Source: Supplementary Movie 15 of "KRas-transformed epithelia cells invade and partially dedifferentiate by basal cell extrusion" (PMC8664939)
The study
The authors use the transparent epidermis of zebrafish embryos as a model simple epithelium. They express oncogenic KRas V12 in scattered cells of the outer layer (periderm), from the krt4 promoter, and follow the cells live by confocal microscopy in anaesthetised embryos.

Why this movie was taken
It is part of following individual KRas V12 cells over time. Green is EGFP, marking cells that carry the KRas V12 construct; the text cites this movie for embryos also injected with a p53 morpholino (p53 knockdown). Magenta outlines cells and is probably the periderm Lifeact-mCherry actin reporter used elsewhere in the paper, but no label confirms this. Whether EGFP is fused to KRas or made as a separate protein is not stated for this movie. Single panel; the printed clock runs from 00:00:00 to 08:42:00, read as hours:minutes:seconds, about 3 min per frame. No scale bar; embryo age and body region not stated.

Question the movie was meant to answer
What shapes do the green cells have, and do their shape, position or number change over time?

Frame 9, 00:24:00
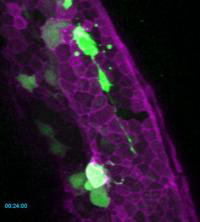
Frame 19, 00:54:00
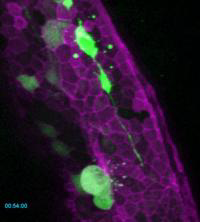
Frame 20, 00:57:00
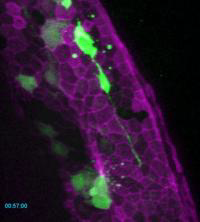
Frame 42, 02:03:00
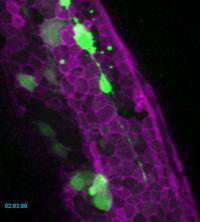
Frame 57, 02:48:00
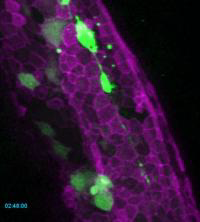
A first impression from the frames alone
The same loss sequence runs twice in one cluster: edge collapse, retraction threads, smooth swelling, sudden disappearance. Seen: two EGFP cells in the same cluster each keep a spread or tapered form, then contract within about 10 minutes into a smooth body, leave threads that break into beads, swell, and are absent one frame later. The first stays rounded and swelling for about 30 minutes, the second for roughly 15-20. Neither shows gradual fragmentation or blebs. Inference: this looks like an ordered programme (deadhesion, then volume increase, then release or lysis) and differs from classical apoptotic fragmentation. The background predicts only that shape, position or number may change. Lytic death, extrusion with osmotic swelling and shear-off into the medium all remain possible, and p53 dependence cannot be judged without controls.

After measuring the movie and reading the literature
Skin cells round up, swell, then vanish
Two neighbouring cells carrying a cancer gene in zebrafish embryo skin pulled in their edges, rounded up, swelled and vanished within one three-minute frame, most likely because they were squeezed out of the skin and burst.

What cannot be tested comes first. The movie has no side view, permeability dye, death reporter or matched control, so direction, rupture and any role of KRas or p53 are inferred or open.

What is seen: two EGFP cells in one cluster, in one embryo, are lost 6 h 54 min apart. The first pulls in its edges over about 12 min, leaves threads that break into beads, and becomes a smooth body. Over 21 min its outline nearly doubles while both colours dim. Between 0:54 and 0:57 it disappears. The second contracts in about 9 min, leaves a beaded trail, stays smooth for 15-18 min and disappears at frame 158. Its swelling is slight, so clear swelling holds for 1 of 2 cells. A blind search for sudden local loss of green picks exactly these two frames from the movie, and drift, repeats and dimming of other cells are excluded.

What it probably is: Movie 2, labelled apical extrusion, contains the same sequence in one of its two lost cells (Fig. 1d). Basal extrusion in Movies 8 and 16 instead gives blebs, fragments and remnants. The CAAX control shows no comparable loss, but has no p53 morpholino. In p53 morphants the paper itself counts apical extrusions, several per KRas embryo and a few in CAAX (Supplementary Fig. 3c), so such a loss is expected.

Burst or drift away? A transient haze appears in both loss frames; its magenta rises are the largest of the movie, with frame 21. At frame 20 the green haze falls off with distance from the lost body. Spilled protein fits. Embryos were set in agarose. Against this, neither event leaves a ghost, although a ball in Movie 4 did; Movies 4 and 2 show no clear haze; and magenta exceeds green and peaks away from the body. A blurred departing cell is not excluded. Osmotic swelling is untested.

What is known: induced inflammasome death makes periderm cells shrink, swell, extrude, round and lyse, with dye uptake (PMC10328535). Ras cells in fish skin swell and leave apically (PMC8933407). The source paper reports apical extrusion but, in what I searched, not swelling or bursting, and cites this movie for a neuron-like cell. What remains is a clear new example of a known kind of loss. A distinct ordered programme is only partly supported.

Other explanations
Apical extrusion and departure of an intact cell (0.17). For: no ghost; body moves left in event 1; a blurred departing cell could also give haze. Against: agarose, dimming before loss, haze graded outward from the site at frame 20.
Basal extrusion with apex pinched off (0.07). For: basal extrusions are at least as common as apical in KRas p53 morphants (Supplementary Fig. 3c) and EGFP falls in them. Against: 2 of 2 basal-extrusion movies opened (8, 16) show blebs, fragments and a remnant; here magenta goes too.
Apoptotic fragmentation and engulfment (0.04). For: beads remain. Against: beads form in retraction, and the body never fragments.
Phototoxic or construct-independent trigger: untested. Movie 1 (CAAX) had no comparable local loss in 35 frames, but is not a p53 morphant; CAAX p53 morphants do show some apical extrusions (2 of 7 embryos by my reading of Supplementary Fig. 3c).
Focus, drift or splice (0.02). Against: checks.

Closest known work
NEAREST: PMC10328535 (opened). Periderm cells with induced ASC specks shrink, bleb, swell, extrude apically, round and lyse, mostly by 5-10 min and some up to 20 min, with DRAQ7 uptake. Same: tissue, order, lytic end. Differs: induced, no oncogene, blebs.
PMC8933407 (opened at keyword passages). RasG12V cells in zebrafish larval skin swell, protrude apically without apoptosis and are eliminated; combined cdkn2a/b and tp53 morpholinos block this. Differs: swelling linked to senescence, not seen as a minutes-long swell of a round cell.
PMC8664939 (source, opened): apical extrusion, Movie 2.
PMC6224566 (abstract only): vSrc cells extrude and split by a misoriented ring.
LEFT AS NEW: only that two spontaneous losses of this kind occur in one cluster of a KRasV12 embryo cited as a p53 morphant, with long swelling in one and haze at both loss frames.

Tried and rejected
Fixed-threshold areas: distorted by neighbours and dimming. Integrated fluorescence as a conservation test: green saturates. Ghost at the site: none in 2 of 2 events. Green annulus haze for event 2: negative. Haze in Movie 4 as positive control: not clear. Background rise in Movie 2 at loss: none. Strong swelling in event 2: not supported, area x1.1-1.4. Same-coloured spill as the body: not matched, since magenta exceeds green.

